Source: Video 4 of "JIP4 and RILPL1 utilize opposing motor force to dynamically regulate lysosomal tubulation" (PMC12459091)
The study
The authors damage lysosomes in cultured cells with the drug LLOME and study LYTL, a process they described earlier in which damaged lysosomes carrying LRRK2 form thin membrane tubules that can be sorted into vesicles. They ask which proteins and which parts of the cytoskeleton are involved.

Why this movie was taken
It is part of the work on LYTL and microtubules. Live human U2OS cells express 3xflag-LRRK2 (not visible), HaloTag-JIP4 (cyan), an adaptor protein used to mark LYTL tubules and material derived from them, and EMTB-mNeonGreen (orange-red), which labels microtubules. Cells had 2 h of LLOME before confocal imaging. A title card comes first. Then two panels of the same field: left, both channels; right, microtubules alone. White arrowheads mark JIP4-positive material chosen by the authors. The caption gives 4 min at 3 s per stack; a clock in seconds is printed, reading 172 s in the last usable frame. Scale bar 2 µm.

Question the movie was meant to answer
How do JIP4-positive structures behave over time, and what is their spatial relation, if any, to microtubules?

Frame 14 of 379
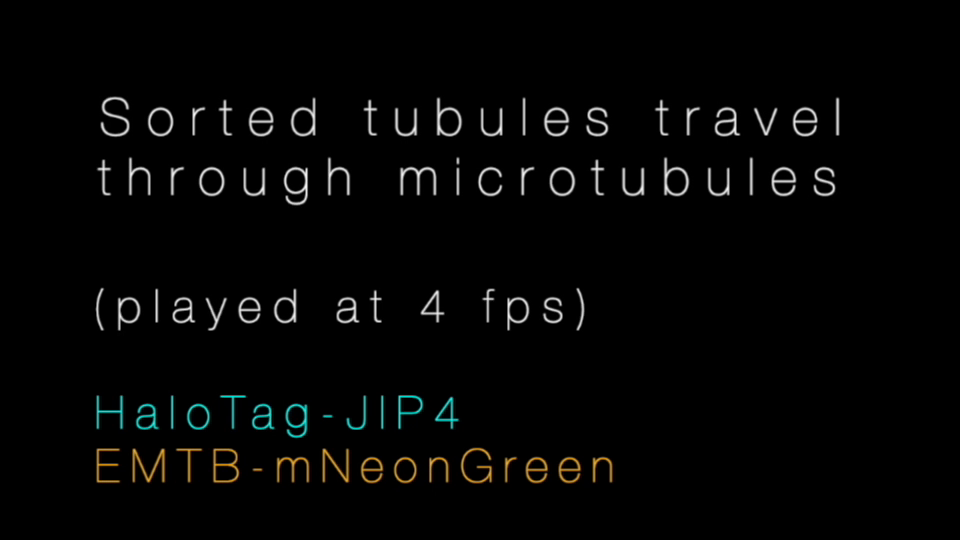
Lysosomes in these U2OS cells have been under attack for two hours, because LLOME accumulates in them and is converted by cathepsin C into polymers that injure their membrane. Earlier work showed that LRRK2, recruited to some damaged lysosomes, phosphorylates Rab GTPases such as Rab10. Phosphorylated Rab10 then brings in JIP4, an adaptor that can bind both kinesin-1 and dynein-dynactin. Membrane is drawn out as thin JIP4-positive tubules, and pieces can detach and move away, probably carrying lysosomal material to other compartments.

Microtubules are the likely tracks: stiff, polar polymers along which kinesin-1 walks toward plus ends and dynein toward minus ends. HaloTag-JIP4 reports tubules and material derived from them, while EMTB, the microtubule-binding domain of ensconsin, decorates the filaments. Neither shows LRRK2, the motors or filament polarity.

The test is whether JIP4 structures follow individual filaments over time, with runs, pauses or turns where filaments bend or cross. Overlap in a single image would be weak evidence in a dense network.

No cell is visible yet. This title card states the authors' conclusion, that sorted tubules travel along microtubules, so the state of the lysosomes and microtubules remains to be seen.

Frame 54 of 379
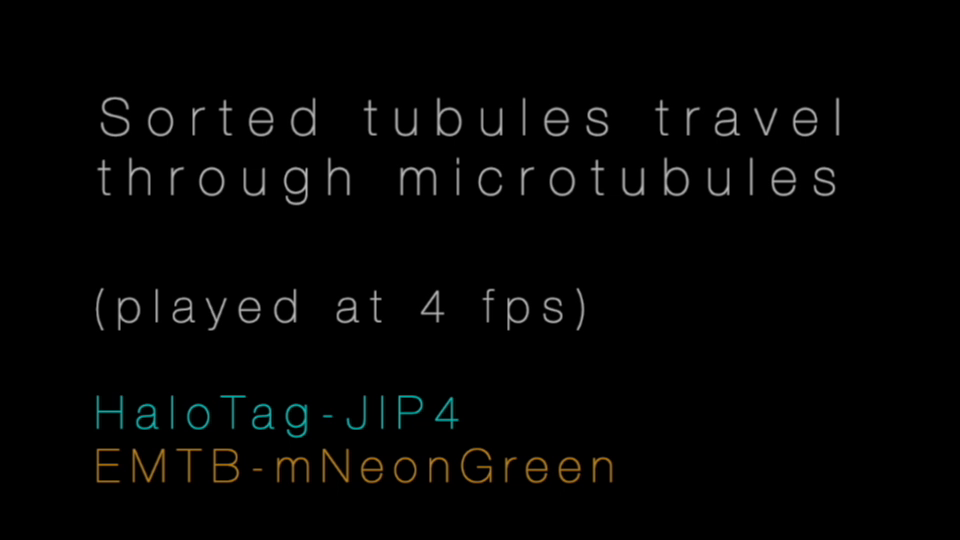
The cells have still not come into view: only the title card is present, now fading, so this interval says nothing about the damaged lysosomes, the JIP4 structures or the microtubules.

The card's playback rate does help in judging the motion to come. Stacks taken every 3 s and shown at 4 per second run about twelve times faster than life. In other cells, kinesin-1 and dynein carry organelles at roughly 0.5 to 1 µm/s during uninterrupted runs, so a JIP4-positive carrier could cover 1.5 to 3 µm between successive stacks, about the length of the 2 µm scale bar. A fast run would then appear as a jump, and the filament it used would have to be inferred. Slower movement, with pauses and reversals, would let a carrier be matched to one microtubule over several stacks, which is the stronger test.

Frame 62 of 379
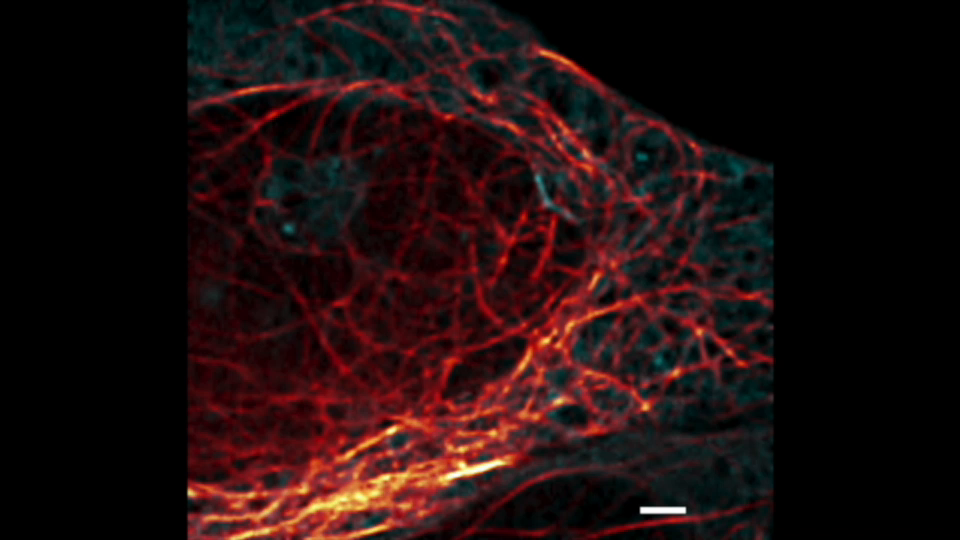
After two hours of LLOME, this U2OS cell still has a dense microtubule array, so tracks for transport remain available. EMTB marks thick bundles curving around a large oval region with little JIP4 haze, probably the nucleus, with finer filaments crossing above or below it. Most JIP4 looks diffuse, as expected for a cytosolic adaptor only partly recruited to membranes. Small dark holes in that haze are probably organelles that exclude it, but whether they are swollen lysosomes cannot be told without a lysosomal marker.

A few JIP4 puncta stand out, along with one bent, elongated structure about 3 µm long at the edge of the nuclear region. Its shape fits a LYTL tubule, still attached or already released, since no parent lysosome can be identified. It lies among several filaments, and a projected stack could superimpose separate layers, so its proximity does not yet show binding. Movement has still to be tested.

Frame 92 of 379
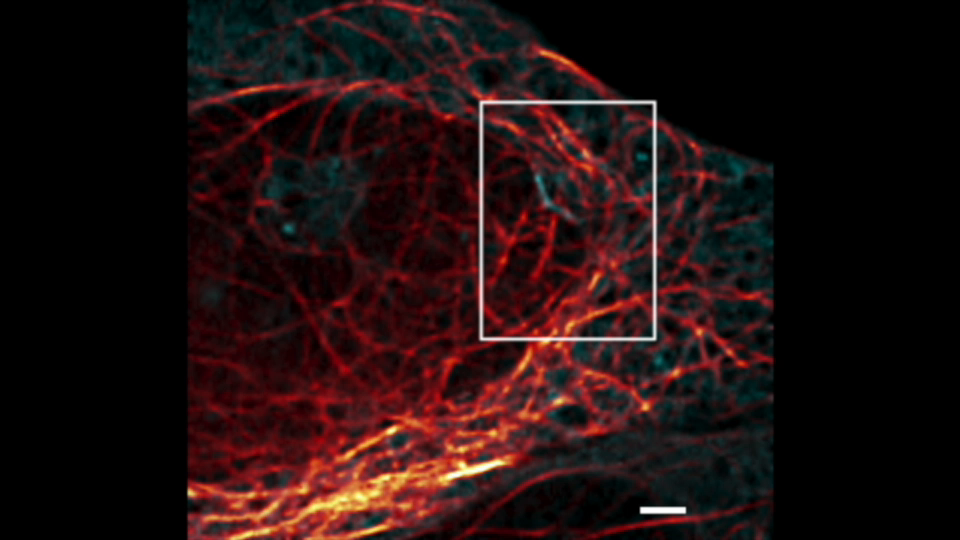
The cell shows no change here: the JIP4 structure, the puncta and even the finest microtubules stay exactly in place. Living microtubules grow, shrink and bend within seconds, so this is almost certainly one time point held on display, and it does not show that the tubule is stationary or anchored.

The authors have boxed a region of roughly 8 by 10 µm at the nuclear edge, around the bent JIP4 structure. Its two straight arms meet at an abrupt but open angle, about 140 degrees. A membrane tubule under tension tends to straighten between its attachment points, so the kink may mark a contact with a filament, or a switch from one filament to another. EMTB signal overlaps the far end of the lower arm, and a filament comes close beneath that arm, making both candidate contacts. A bend in the membrane itself, or overlap in depth, would look the same. If filaments guide it, the structure should move along their paths.

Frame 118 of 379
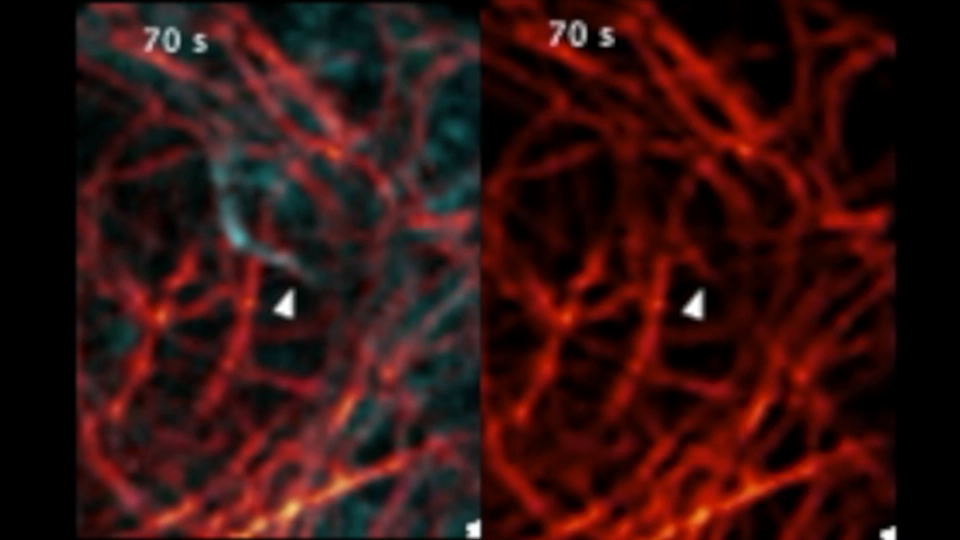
The JIP4-positive tubule begins to thin in its upper arm without travelling. In the first live step, from 67 to 70 s, JIP4 falls by about half in the middle of that arm, leaving a faint patch at its upper end, while JIP4 stands out more at the bend. The bend keeps nearly the same angle, and the far tip of the lower arm stays in place. An uninterrupted kinesin-1 or dynein run could have covered 1.5 to 3 µm in that time, so this step shows no such run. The membrane may be stretching thin or starting to separate there, or losing JIP4 locally; tilting out of focus could also weaken the arm.

The filament rising from below keeps its upper end against the tubule near the bend, so it remains the best candidate contact. Finer EMTB-marked filaments beside the tubule shift slightly, which shows that this network is live. No strong filament clearly follows both arms, so guidance along a track is still unproven.

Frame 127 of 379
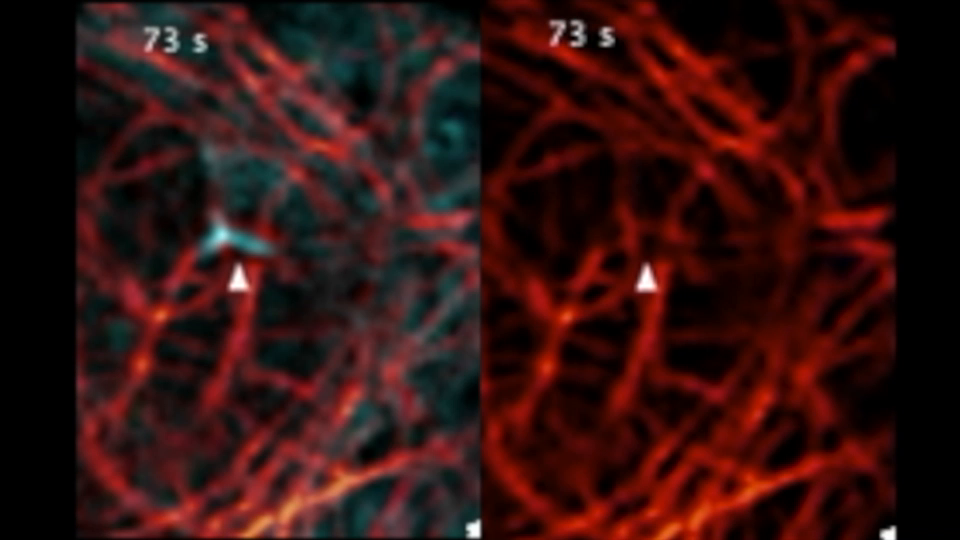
The JIP4-positive tubule now moves and reshapes quickly, as if pulled onto a different filament. Between 70 and 73 s its long upper arm is reduced to a short stub, with only a faint spot left near that arm's former end and no JIP4 above the haze between them, so the arm either retracted or broke where it had thinned. The far tip of the lower arm draws back by about 0.6 µm. A new arm about 0.5 µm long reaches the upper end of a neighbouring EMTB-marked filament and roughly continues its line. Retraction at one end with extension at the other, averaging about 0.2 µm/s at the retreating tip, suits a motor, perhaps JIP4-linked, pulling the membrane onto that filament while other contacts let go. Elastic recoil after a release could explain the shortening, but less easily the new arm.

The three-armed shape may be a true branch or a folded tubule caught mid-turn. The filament from below still ends near the other arm, so that contact may persist.

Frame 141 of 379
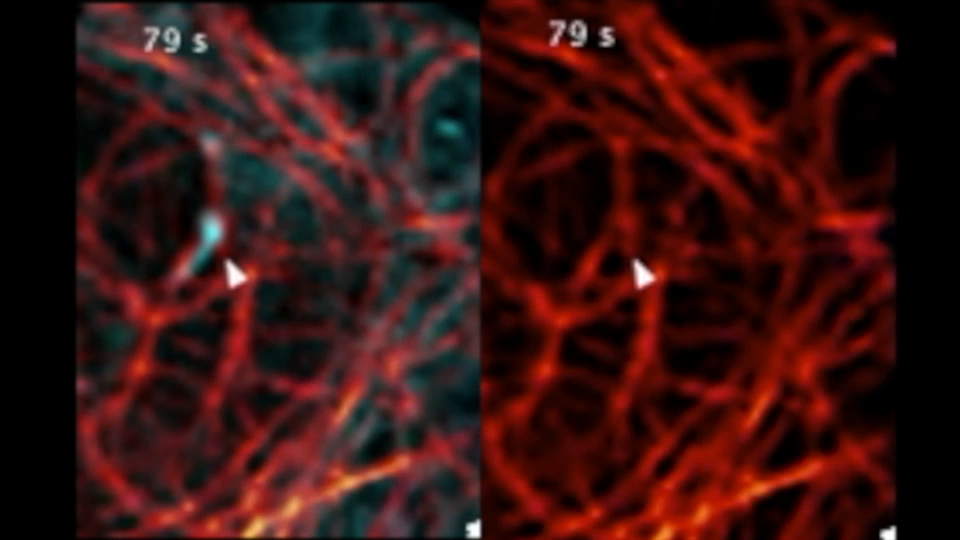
The JIP4-positive tubule finishes its transfer onto the neighbouring microtubule, the strongest sign so far of guidance along a track. From 73 to 76 s the arm toward the filament rising from below shortens slightly, while the newer arm keeps its place on the neighbouring filament. By 79 s the first arm is gone and the tubule is a rod about 1.4 µm long, its leading tip roughly 0.5 µm farther along that filament. Motors gripping this track probably won a tug-of-war once the opposing contact let go; recoil may have helped withdraw the losing arm. The filament from below stays put as the tubule leaves, so any contact there was temporary.

The tubule's rear forms a bright knob where EMTB shows the filament bending upward, perhaps membrane gathered from the retracted arm. A JIP4 spot about 1.7 µm farther up the same path, now clearly brighter, lies where the old upper arm ended. With no JIP4 detectable between it and the knob, it is probably a remnant already separate, unless a neck too thin to see remains. Filament polarity is unknown, so kinesin-1 and dynein remain equally possible.

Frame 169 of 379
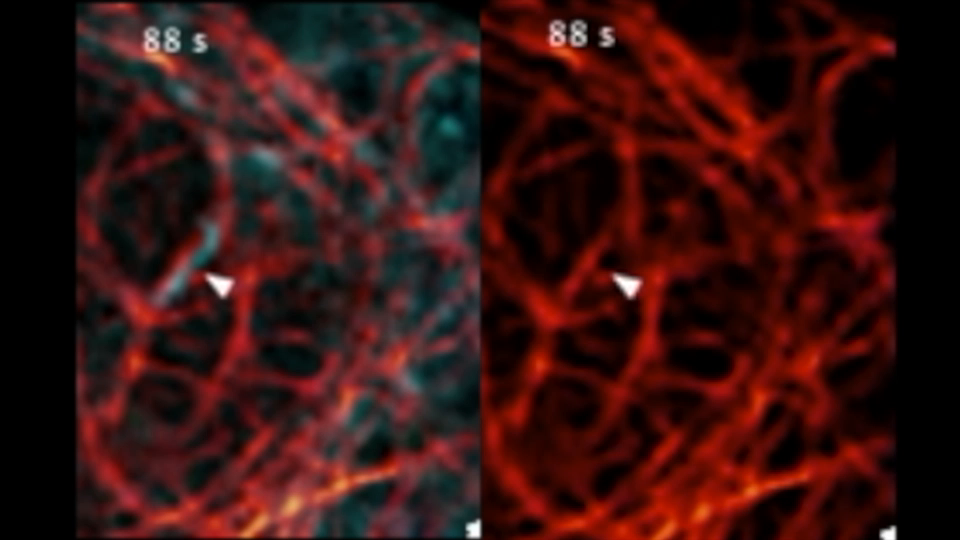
The JIP4-positive tubule stretches along its new microtubule rather than running down it, then largely pauses. Between 79 and 85 s its leading tip advances about 0.6 µm toward the junction with neighbouring filaments, while the rear stays at the bend. The bright knob spreads into a thinner, more even tubule about 1.9 µm long, supporting the idea that gathered membrane was stored there. Motors probably pull the front against drag or a second contact at the rear. The tubule bows at 82 s, then lies nearly straight along the oblique EMTB-marked filament through 88 s, repeating its upward bend at the rear. This matched shape strengthens the case for track guidance.

The upper JIP4 spot, the likely remnant of the old arm, now probably leaves as a second carrier. It elongates where filaments of the upper bundle meet at 85 s, and by 88 s a patch of similar brightness lies about 1 µm along one of them, near 0.3 µm/s. A fainter patch at the other end of the elongated shape suggests that it may have divided. The 3 s gap leaves both identities inferred.

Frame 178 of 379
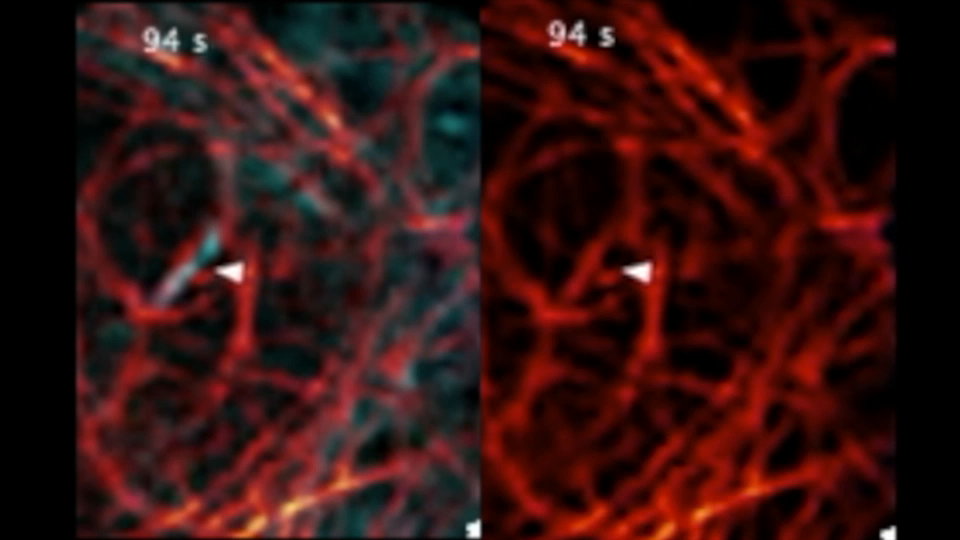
The JIP4-positive tubule stays parked on its oblique microtubule, so the pause noted at 88 s now lasts at least 6 s. Its leading tip remains near the filament junction and its length stays about 1.9 µm. Only the rear changes: it keeps its upward hook at 91 s, then lies straighter along the filament by 94 s. Probably the last contact with the upward-running filament loosened, or motors aligned the rear with the main track. The junction ahead may obstruct motors, but balanced opposing motors or a tether would also hold it.

The second JIP4-positive piece keeps going. It shifts about 0.5 µm by 91 s and 0.7 µm more by 94 s, near 0.2 µm/s, in the same direction as its step at 85 to 88 s and oriented along an EMTB-marked filament. Continuous travel from the earlier spot is therefore the simplest reading, so a remnant of the old upper arm is probably being carried off while the main tubule waits.

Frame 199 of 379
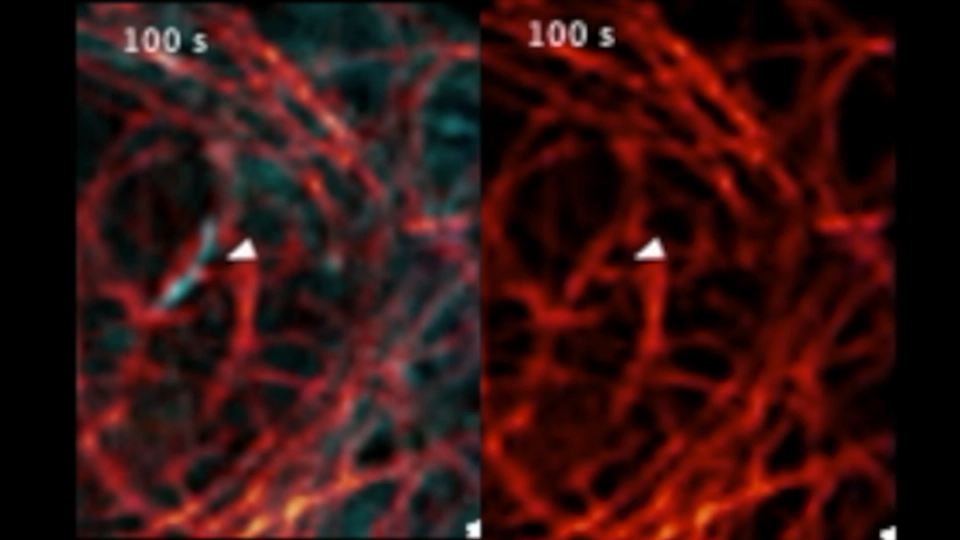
The JIP4-positive tubule stays held on its oblique microtubule while its membrane is rearranged, extending the pause to about 12 s. Its leading tip remains near the filament junction and its length barely changes, but by 100 s JIP4 is concentrated in the front half, and the rear is a thin hook turned upward along the course of the EMTB-marked filament. The rear straightening at 94 s was therefore temporary, which weakens my suggestion that a last rear contact had loosened. A rear attachment, or motors still engaged there, would explain the hook's return. Around 100 s a filament joins the tubule's path at the bend, a possible second contact.

The second JIP4 piece probably keeps moving away from the upper bundle, about 0.3 µm by 97 s and 0.9 µm by 100 s, and ends as a faint, compact spot. This uneven speed suits motor transport, but it passes beyond the end of the distinct EMTB-marked segment, so its track, and even its identity, are uncertain.

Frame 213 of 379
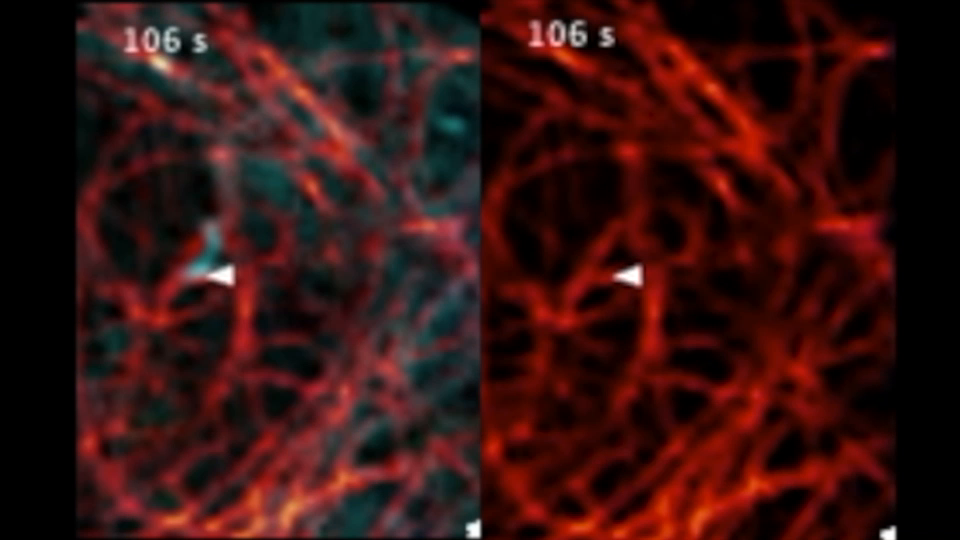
The JIP4-positive tubule ends its pause by reversing: the tip that had been leading withdraws from the filament junction while the rear stays near the bend. At 103 s the tubule still lies almost straight along the oblique microtubule, but by 106 s that tip has drawn back about 0.7 µm (averaging roughly 0.25 µm/s) and the tubule is a short, bent piece. The EMTB-marked track persists after the tip leaves, so loss of the filament does not explain the withdrawal. Probably the front grip failed and membrane tension recoiled it toward a rear contact, or opposing motors won; both fit a tether at the rear.

The middle now bows off the oblique filament, and the retracted tip lies where a filament joins it from the side. This may begin another track switch, or be slack membrane buckling. Guidance therefore looks intermittent, with contacts that hold and release.

The second JIP4 piece is no longer distinguishable, so its fate is unknown.

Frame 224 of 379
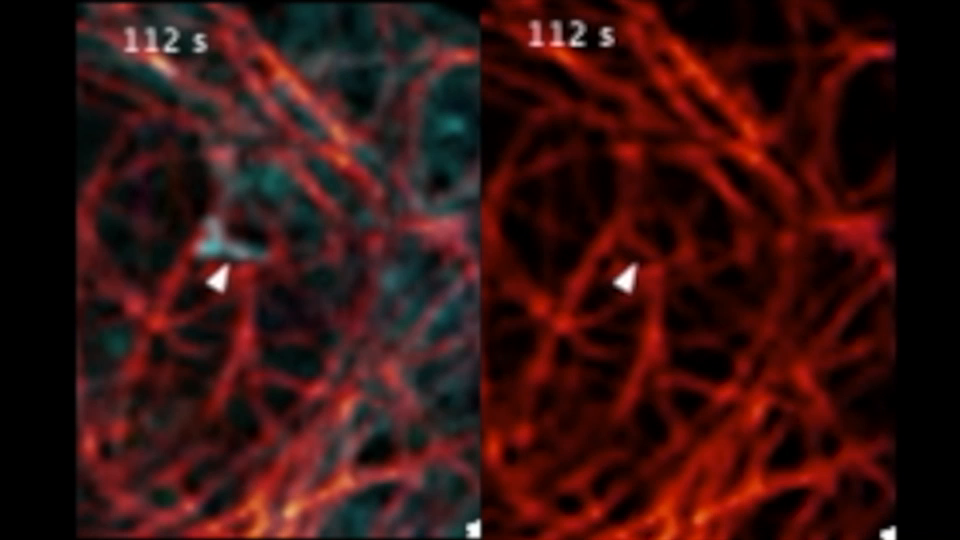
The JIP4-positive tubule starts a second track switch, back toward the filament rising from below that it left around 79 s. By 109 s it has pulled clear of the lower oblique microtubule and compacted into a bright elbow near the bend, with a short foot sideways where EMTB marks a small link to that filament's upper end. By 112 s the foot is a thin arm about 1 µm long that reaches or slightly passes this end, while the short upper stub barely moves.

New outward growth favours motors pulling membrane along a side filament over slack buckling, which I had left open. The elbow probably supplied the membrane, and the persistent stub suggests the rear is still held. This repeats the three-armed shape seen at 73 s, now in the opposite direction, so filament crossings seem to be where the tubule changes tracks. The link shifts by 112 s, so its match to the arm is imperfect.

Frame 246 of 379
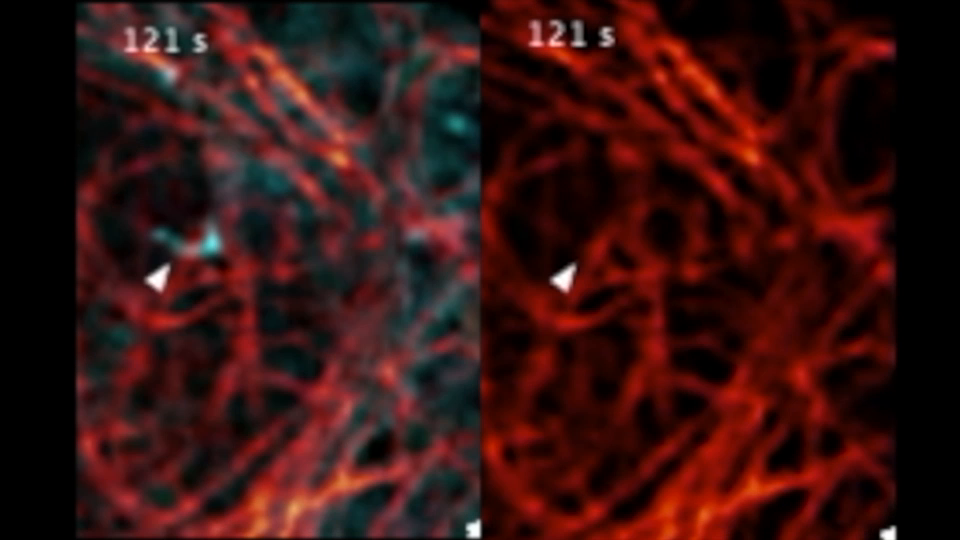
The JIP4-positive tubule keeps probing in new directions without leaving the bend, and the second track switch I described did not hold. By 115 s the arm toward the filament rising from below is gone, and the membrane has gathered into a bright rod about 1 µm long. By 118 s the rod stands more upright, its upper end about 0.3 µm farther up, with a faint foot at its base. By 121 s this upper part has collapsed to a stub on a bright knob, and a thin arm reaches about 1 µm toward the EMTB-poor oval area.

Short-lived arms drawn from one small membrane reserve suit motors that bind and let go while a contact near the bend holds. The newest arm, however, crosses the oblique microtubule rather than following it, and no distinct filament underlies its far end. A dim microtubule, another cytoskeletal contact or free flexing is possible, so this step weakens the case for continuous guidance. The oblique filament's lower part also fades from 118 s, so that former track may have moved or shortened.

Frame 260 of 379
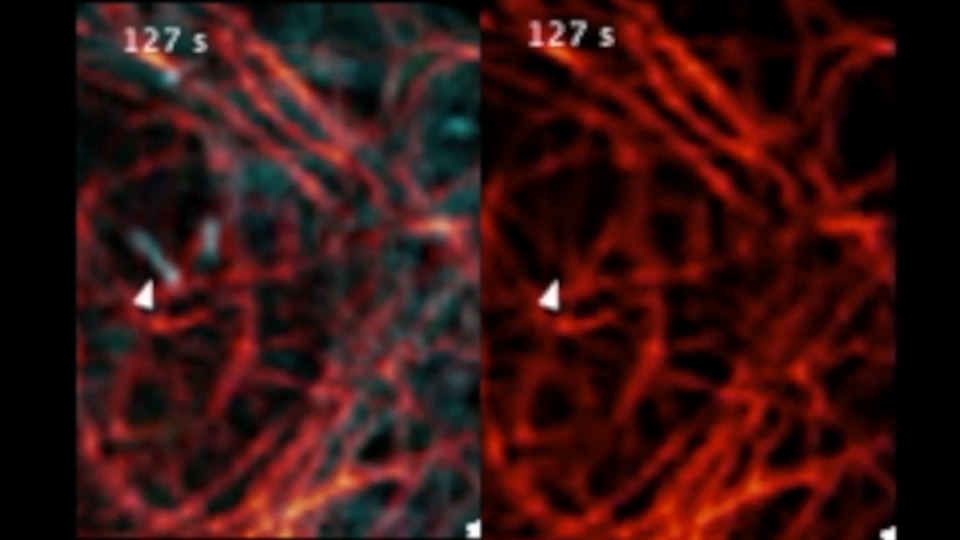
The JIP4-positive tubule appears to divide. At 121 s the thin arm was still continuous with the bright knob, but by 124 s two pieces are visible: an oblique rod a little over 1 µm long and an upright stub of about 0.6 µm. No JIP4 is detectable between them, and the gap is still there at 127 s, so this is more than a one-stack flicker. Motors pulling on the arm while the rear was held could have thinned the membrane until it broke, consistent with sorting of tubule pieces. A neck too thin to detect, or two overlapping structures coming apart, remains possible.

The stub stays put, roughly along the upward-turning EMTB filament, which favours a rear contact there. The rod shifts about 0.3 µm farther away by 127 s. Its lower end touches the oblique microtubule near the junction, but no distinct filament underlies the rest, so its track is unproven. The oblique filament is distinct at 124 s, so the fading I noted was not simple loss.

